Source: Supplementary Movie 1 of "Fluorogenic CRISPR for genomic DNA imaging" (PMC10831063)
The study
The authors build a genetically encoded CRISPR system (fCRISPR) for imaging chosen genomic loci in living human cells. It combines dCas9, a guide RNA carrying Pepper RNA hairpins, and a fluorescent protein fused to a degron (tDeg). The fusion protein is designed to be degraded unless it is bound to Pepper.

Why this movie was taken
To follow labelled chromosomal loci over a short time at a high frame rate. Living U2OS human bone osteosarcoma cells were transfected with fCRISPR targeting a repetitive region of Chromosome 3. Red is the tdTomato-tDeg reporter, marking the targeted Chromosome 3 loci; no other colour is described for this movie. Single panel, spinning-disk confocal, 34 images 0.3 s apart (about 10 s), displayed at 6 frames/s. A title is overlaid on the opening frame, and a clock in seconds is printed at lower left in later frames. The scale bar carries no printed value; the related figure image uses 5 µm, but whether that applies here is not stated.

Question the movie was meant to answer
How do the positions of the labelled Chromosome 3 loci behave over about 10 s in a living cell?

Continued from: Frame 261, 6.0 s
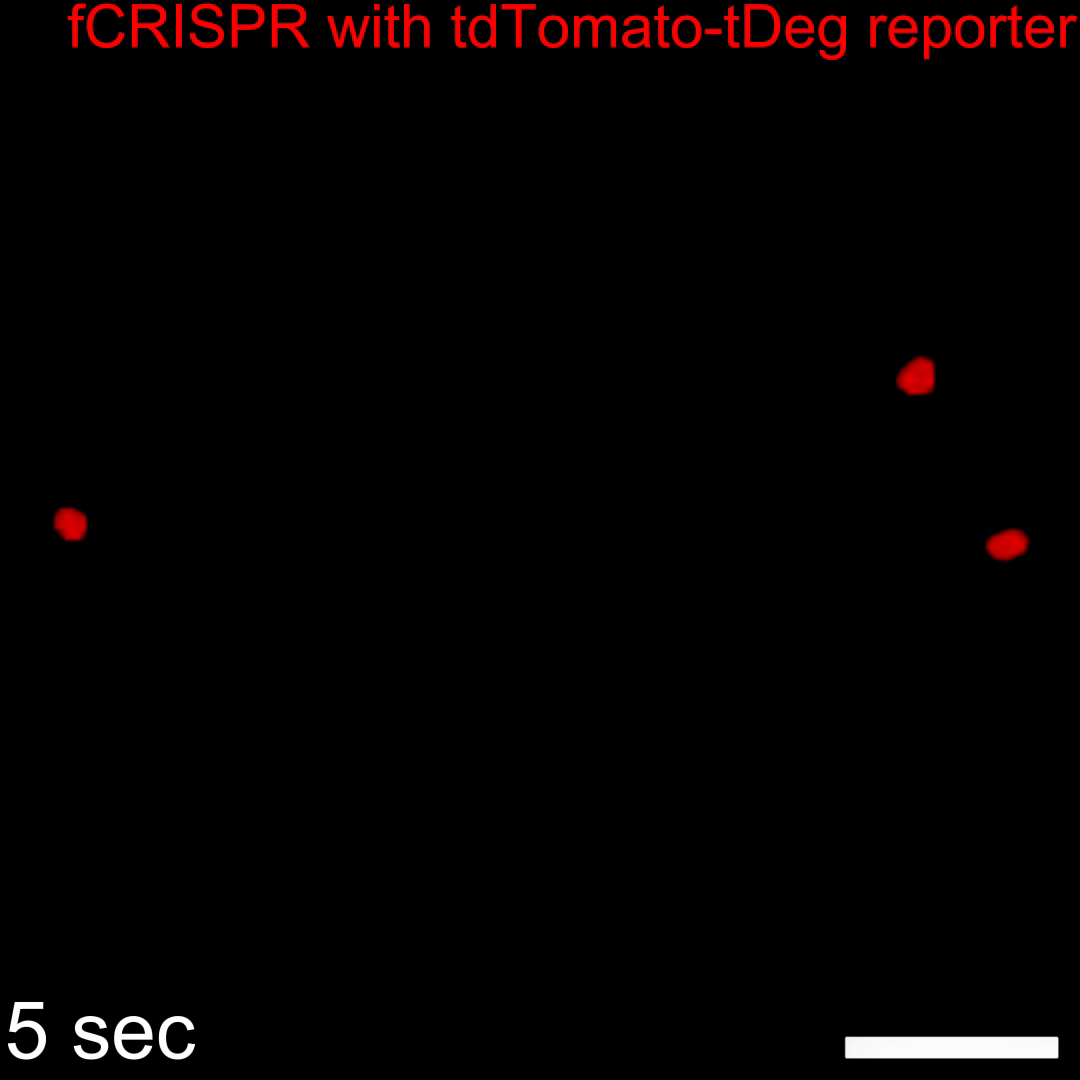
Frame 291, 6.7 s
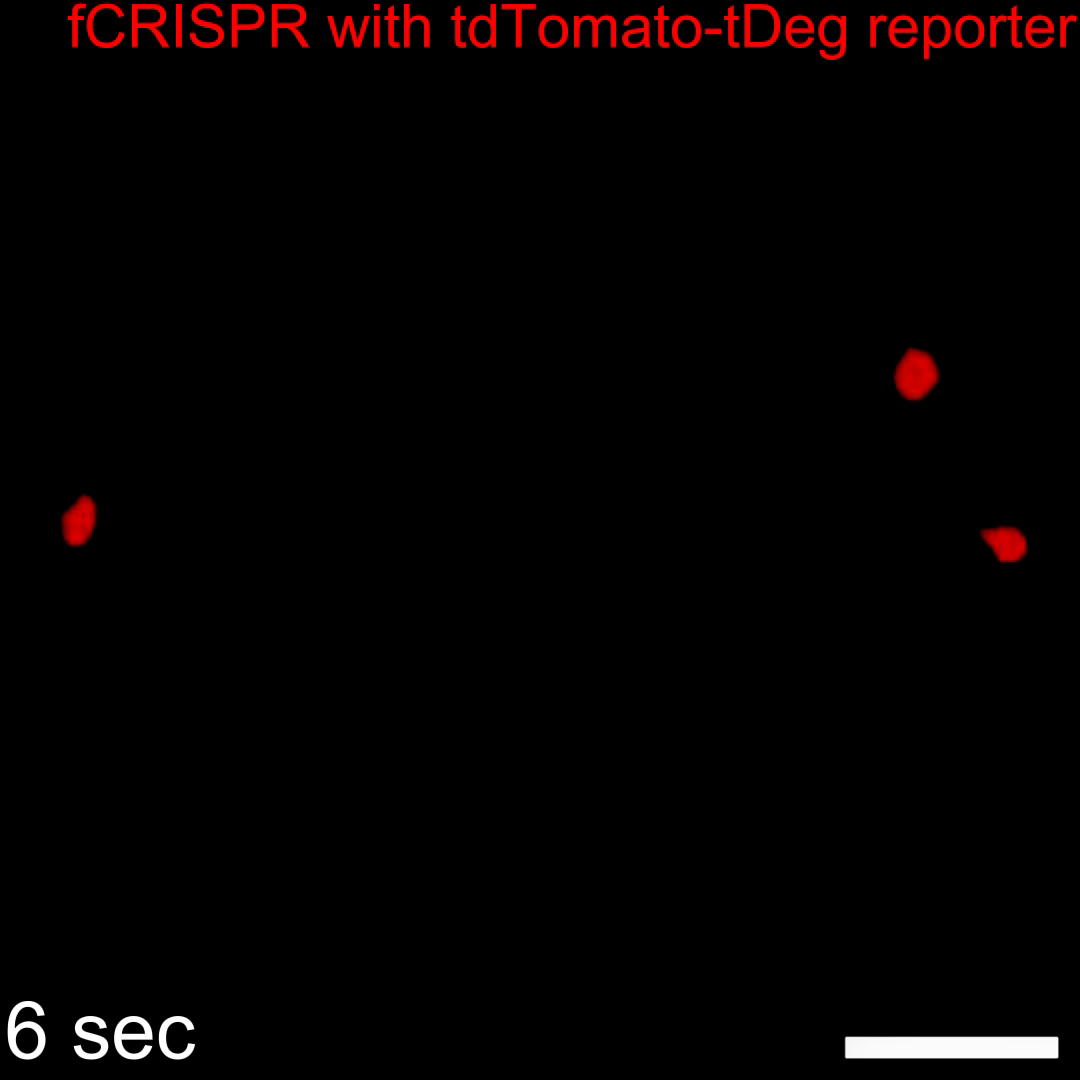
The upper and distant Chromosome 3 loci each make an apparent move of about 0.2 µm, if the scale bar is 5 µm, in different steps, so chromatin is probably shifting locally rather than with the nucleus. The upper locus goes first, toward the distant one within about 0.3 s, and then recovers roughly a third of that distance. Its trailing edge moves less than its leading edge, so part of this is outline change. The distant locus first shrinks and pushes a small lobe toward the pair, then reappears in the next acquisition as a larger, steep oval with both side edges shifted that way by about a quarter of its starting width. Thermal or ATP-driven jitter could contribute, but the outlines changed so much that signal fluctuation may inflate both distances, and the distant locus would have to return to show confinement.

The upper focus runs diagonally, then sideways, then upright in successive acquisitions. The last two outlines are only slightly elongated, and in most earlier acquisitions this focus lay near its familiar diagonal, so the swing only modestly weakens the case for an elongated array with a preferred axis. The lower one tilts, then gains a pointed corner, probably noise or a briefly visible array edge. Regrowth of the upper and distant foci again shows their earlier shrinkage was not lasting reporter loss.

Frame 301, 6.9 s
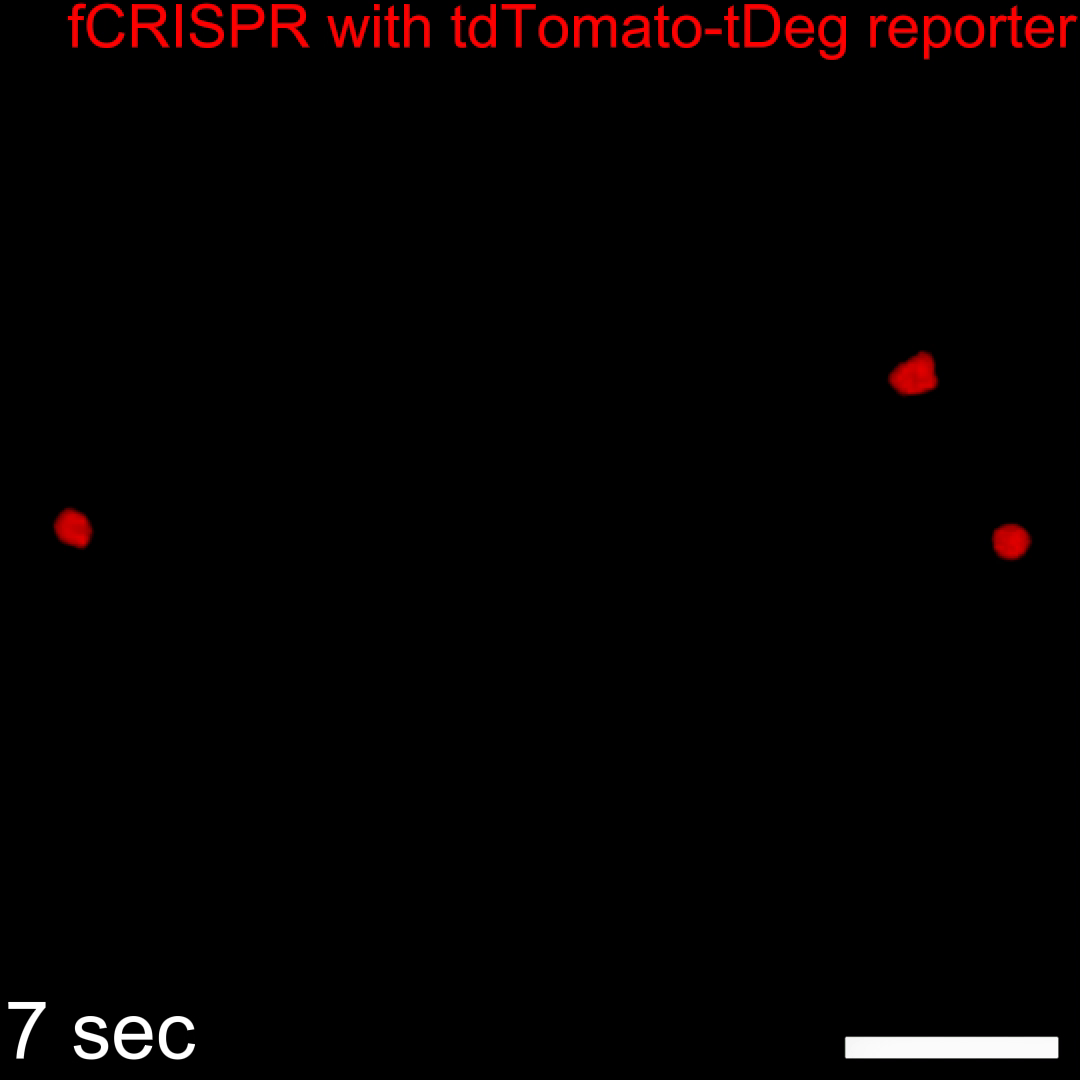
The distant Chromosome 3 locus moves back over more than half of its recent sideways excursion in what is probably one 0.3 s step. This is the partial return that confined chromatin jitter would predict, and it argues against the earlier move starting a sustained journey. Both side edges shift away from the pair, by roughly 0.1 to 0.2 µm if the scale bar is 5 µm. The accompanying downward shift is mostly loss of the oval's top, so it is weaker evidence of motion. A restoring pull from the chromatin polymer could contribute, but one reversal also fits random jitter or localisation error in an outline that has changed again.

The lower locus shifts slightly the opposite way, while the upper one stays nearly centred, so the nucleus or stage did not simply carry all three. The lower focus loses its pointed corner and becomes round, favouring noise or a briefly visible array edge over lasting extension. The upper one drops its upright oval for a notched, roughly triangular outline whose long axis leans back toward its usual diagonal.

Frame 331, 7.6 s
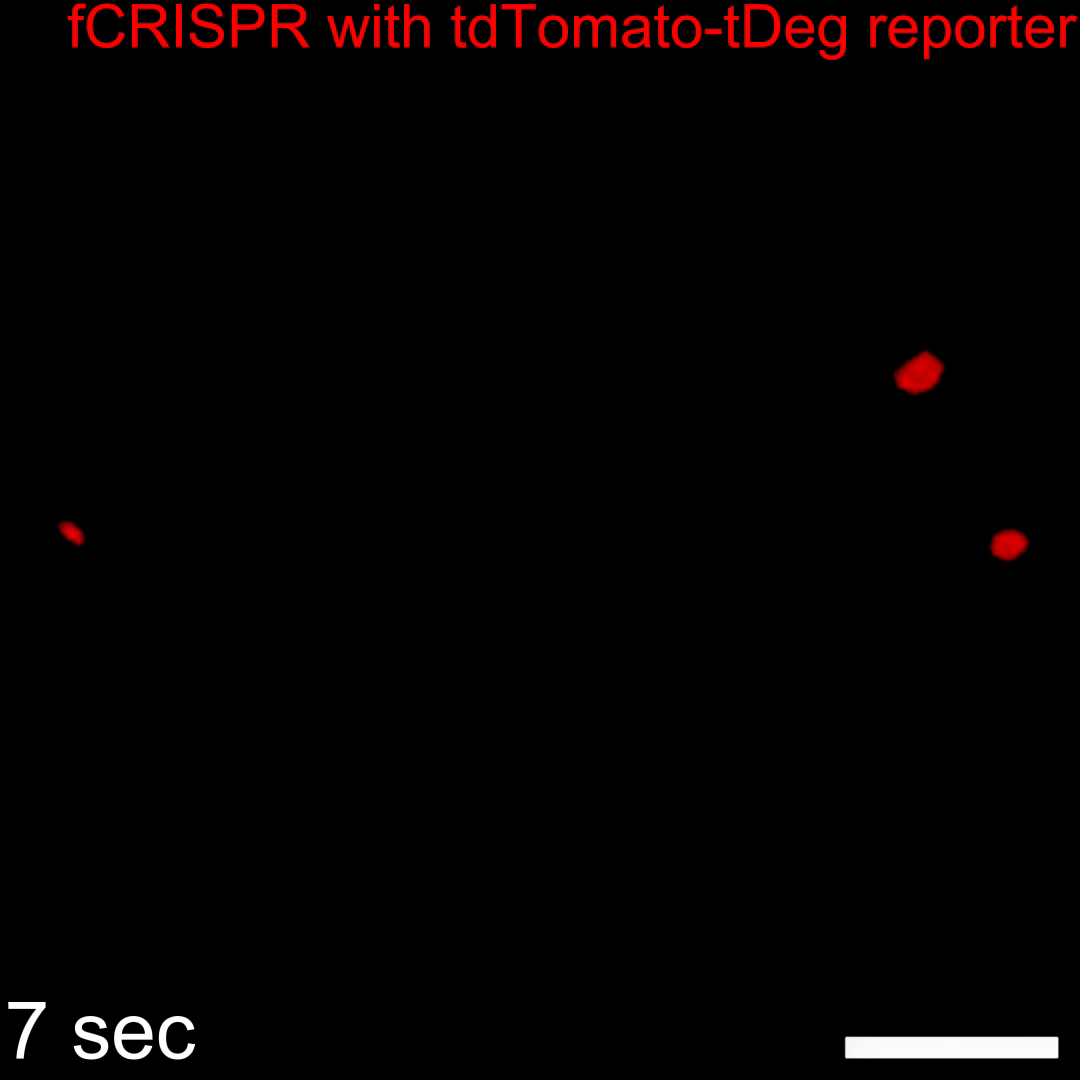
The distant Chromosome 3 locus abruptly loses most of its visible signal, and because the pair changes far less, the cause is probably at least partly local. It remains compact for two acquisitions, then collapses in what is probably one 0.3 s step to a thin sliver, about two fifths of its area just before. The sliver lies almost wholly inside the earlier outline, so its downward centre shift need not be travel, and the excursion toward the pair has not resumed.

The lower locus also shrinks, by about a fifth over this interval, while the upper one stays large. Stage focus drift, dimmer illumination or a tilt of the nucleus could therefore contribute, but none alone explains so unequal a loss. The distant array may have moved slightly along the optical axis, or a small signal dip may have dropped its rim below the display cutoff. Proteasomal loss is an unlikely cause at this speed, but reporter unbinding remains possible; regrowth would favour focus or noise.

The upper locus narrows, regrows and ends about a tenth of its width farther from the distant locus. The lower one shifts the opposite way, then partly returns, as separate confined jitter would predict.

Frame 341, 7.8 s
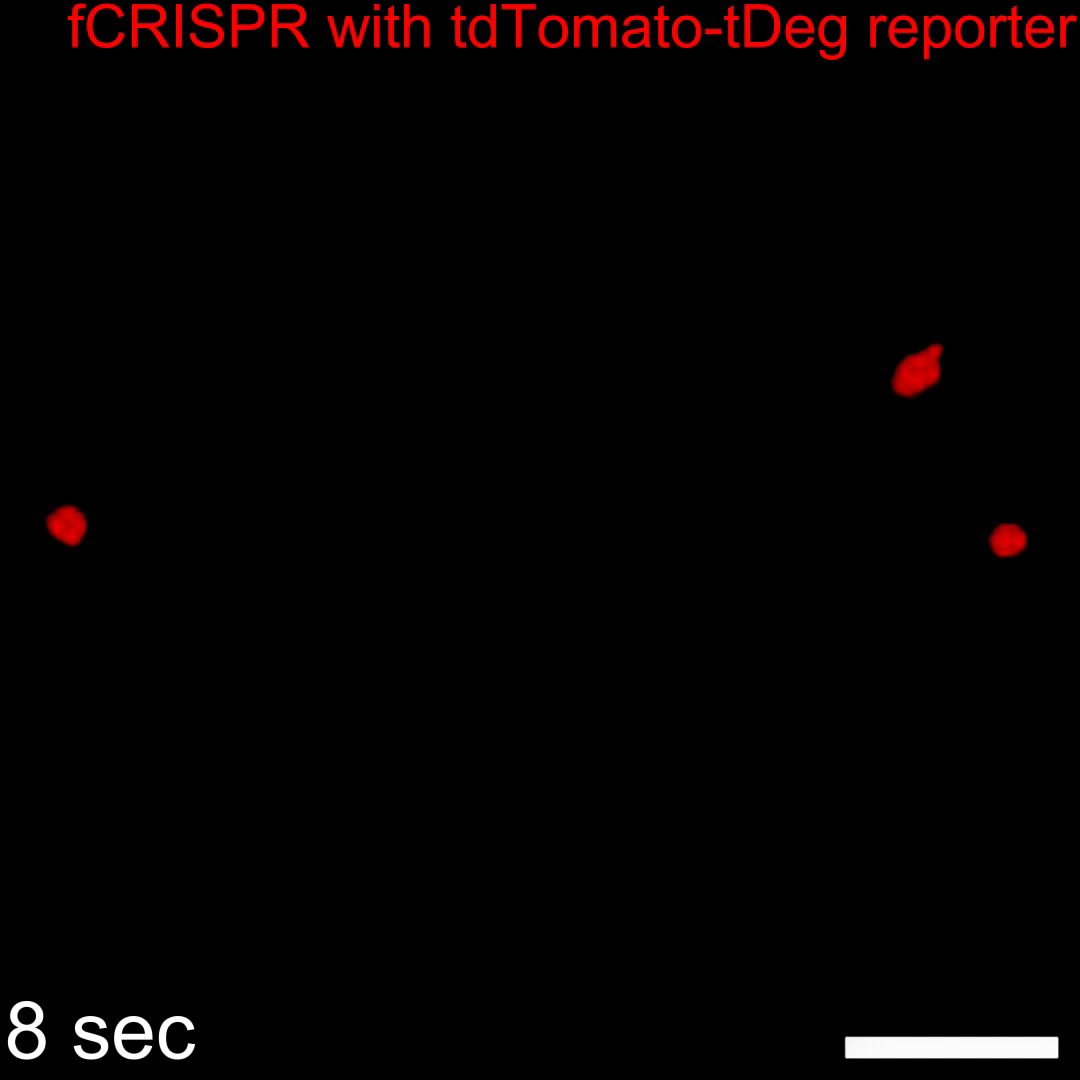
The distant Chromosome 3 locus regains its full tdTomato-tDeg focus in what is probably one 0.3 s step, so its guide RNA-bound reporter was most likely never lost. Refilling an emptied array would need many fresh reporters at once, which is unlikely where the degron is meant to keep the free pool small. A brief axial excursion of tethered chromatin, or a signal dip below the display cutoff, fits better, and this movie can't separate them. The sliver lies inside the regrown outline, and the edges facing the pair and below hardly move while signal returns on the other sides, so the apparent centre shift is mostly recovery, not travel.

The upper locus grows a small knob at one end of its familiar diagonal, perhaps a stray array segment or partly resolved sister, but one appearance could be noise. The lower locus becomes rounder as both its top and bottom shift slightly toward the upper one, within confined jitter or measurement error.

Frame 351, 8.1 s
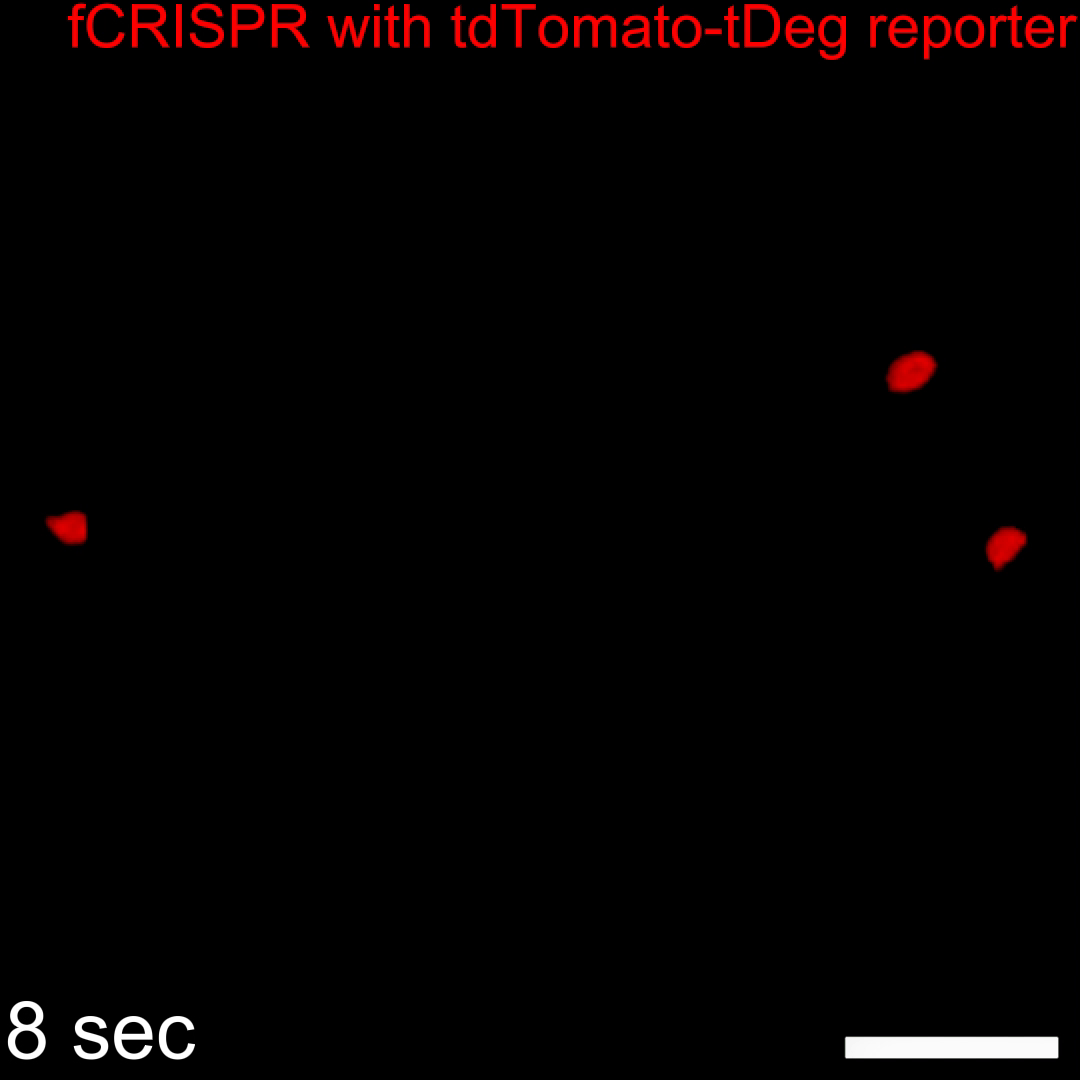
The upper Chromosome 3 locus makes a small move toward the distant locus in what is probably one 0.3 s step, still well within its familiar neighbourhood. Both sides of its main body shift together by about a tenth of its length, roughly 0.1 µm if the scale bar is 5 µm, so displacement is more likely than an outline change alone. This suits confined chromatin jitter, though it is near the likely measurement error.

The upper locus's knob has vanished, leaving a smooth diagonal oval, so my suggestion of a stray array segment or partly resolved sister gains no support. The lower focus now carries its own small point at the end away from its neighbour. Such brief projections on different loci favour photon noise, or dim array edges crossing the display cutoff, over stable structures. The lower locus's downward shift is mostly this extension.

The distant focus loses part of its rim and becomes triangular, but both side edges hold. It stays far larger than the sliver, so its recovery persists.

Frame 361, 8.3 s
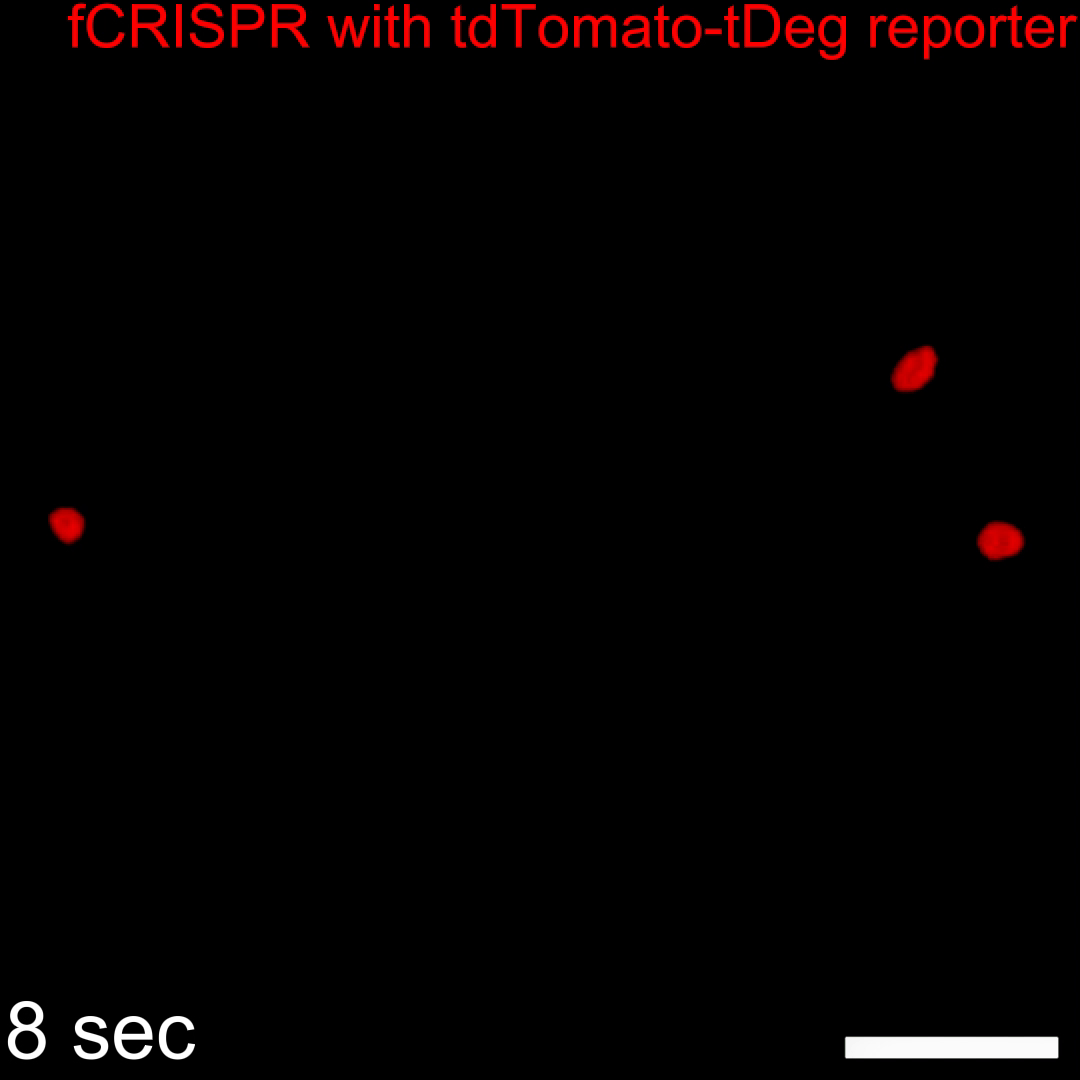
The Chromosome 3 loci remain confined in what is probably one 0.3 s step, with a hint of shared motion beneath their separate jitter. The top edges of all three foci advance by a similar small amount, about 0.1 µm if the scale bar is 5 µm. A slight nuclear or stage shift could contribute, but the bottom edges of the upper and distant foci barely move, and the sideways changes differ, so a simple rigid shift doesn't explain everything.

The lower locus loses its point and fills out toward the distant locus while its opposite side nearly holds, so much of its apparent move is outline change. The point's disappearance supports noise or a dim array edge over a stable projection. The upper locus loses signal on its side facing the distant locus and tilts more steeply, offering only weak evidence that its last move is reversing. The distant focus rounds up close to its previous centre, with its recovered signal still present.

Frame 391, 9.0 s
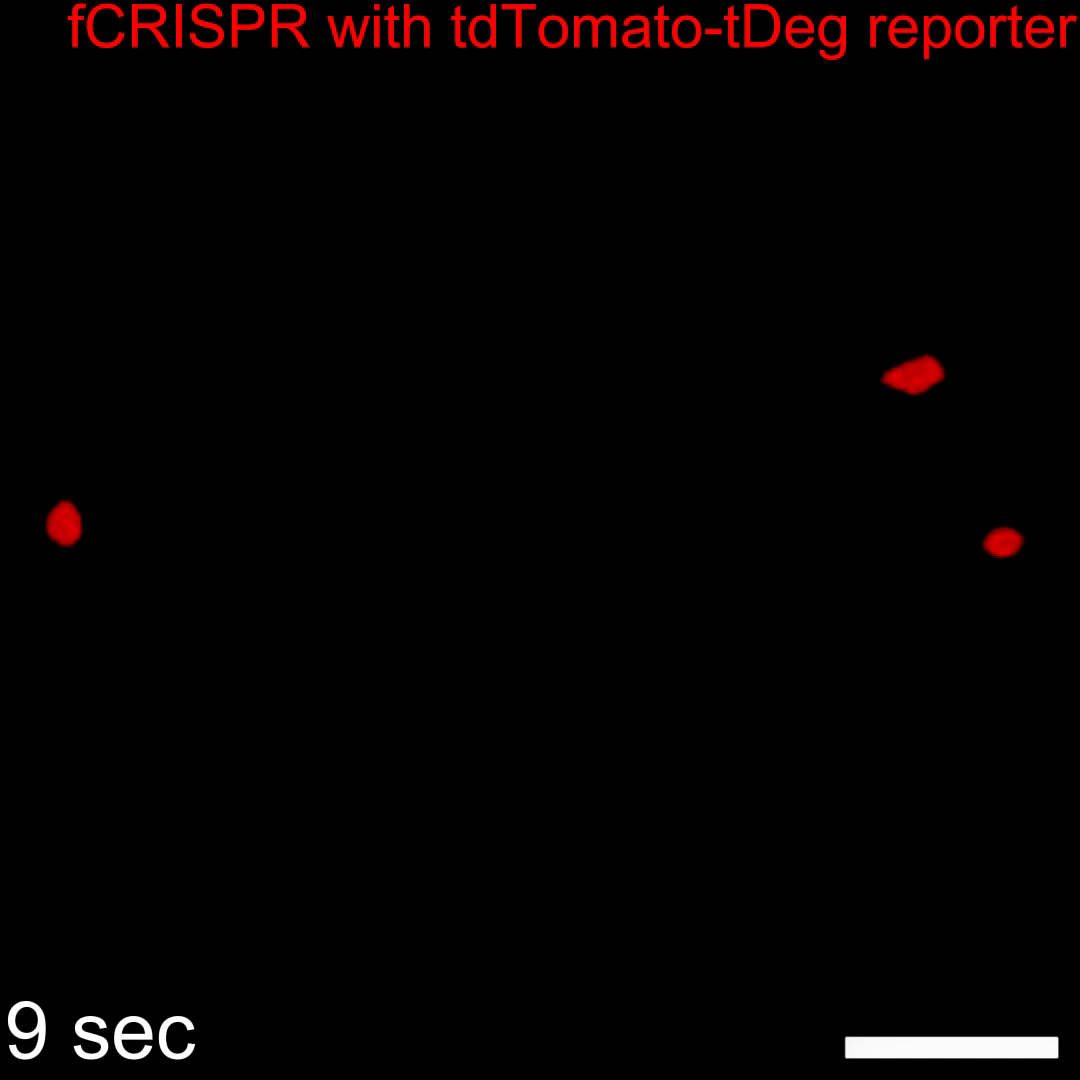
The Chromosome 3 loci keep fluctuating around almost fixed centres over roughly 0.8 s, as tethered chromatin should. The lower locus is the clearest case: it wanders away from the distant locus, comes partly back and ends within about 80 nm of its start, if the scale bar is 5 µm. The upper locus holds its sideways position but drifts about 0.13 µm toward its neighbour. Because the distant locus stays nearly centred and its top extends while the upper locus's top retreats, last interval's hint of shared nuclear motion gains no support.

The upper focus flattens, broadens, then stretches at both ends, with a point facing the distant locus only in the latest acquisition. An array end swinging into focus could produce this, but earlier projections that vanished make noise near the display cutoff at least as likely. The lower focus shrinks while the distant one enlarges, which argues against uniform bleaching or dimming, and does not by itself indicate reporter loss.

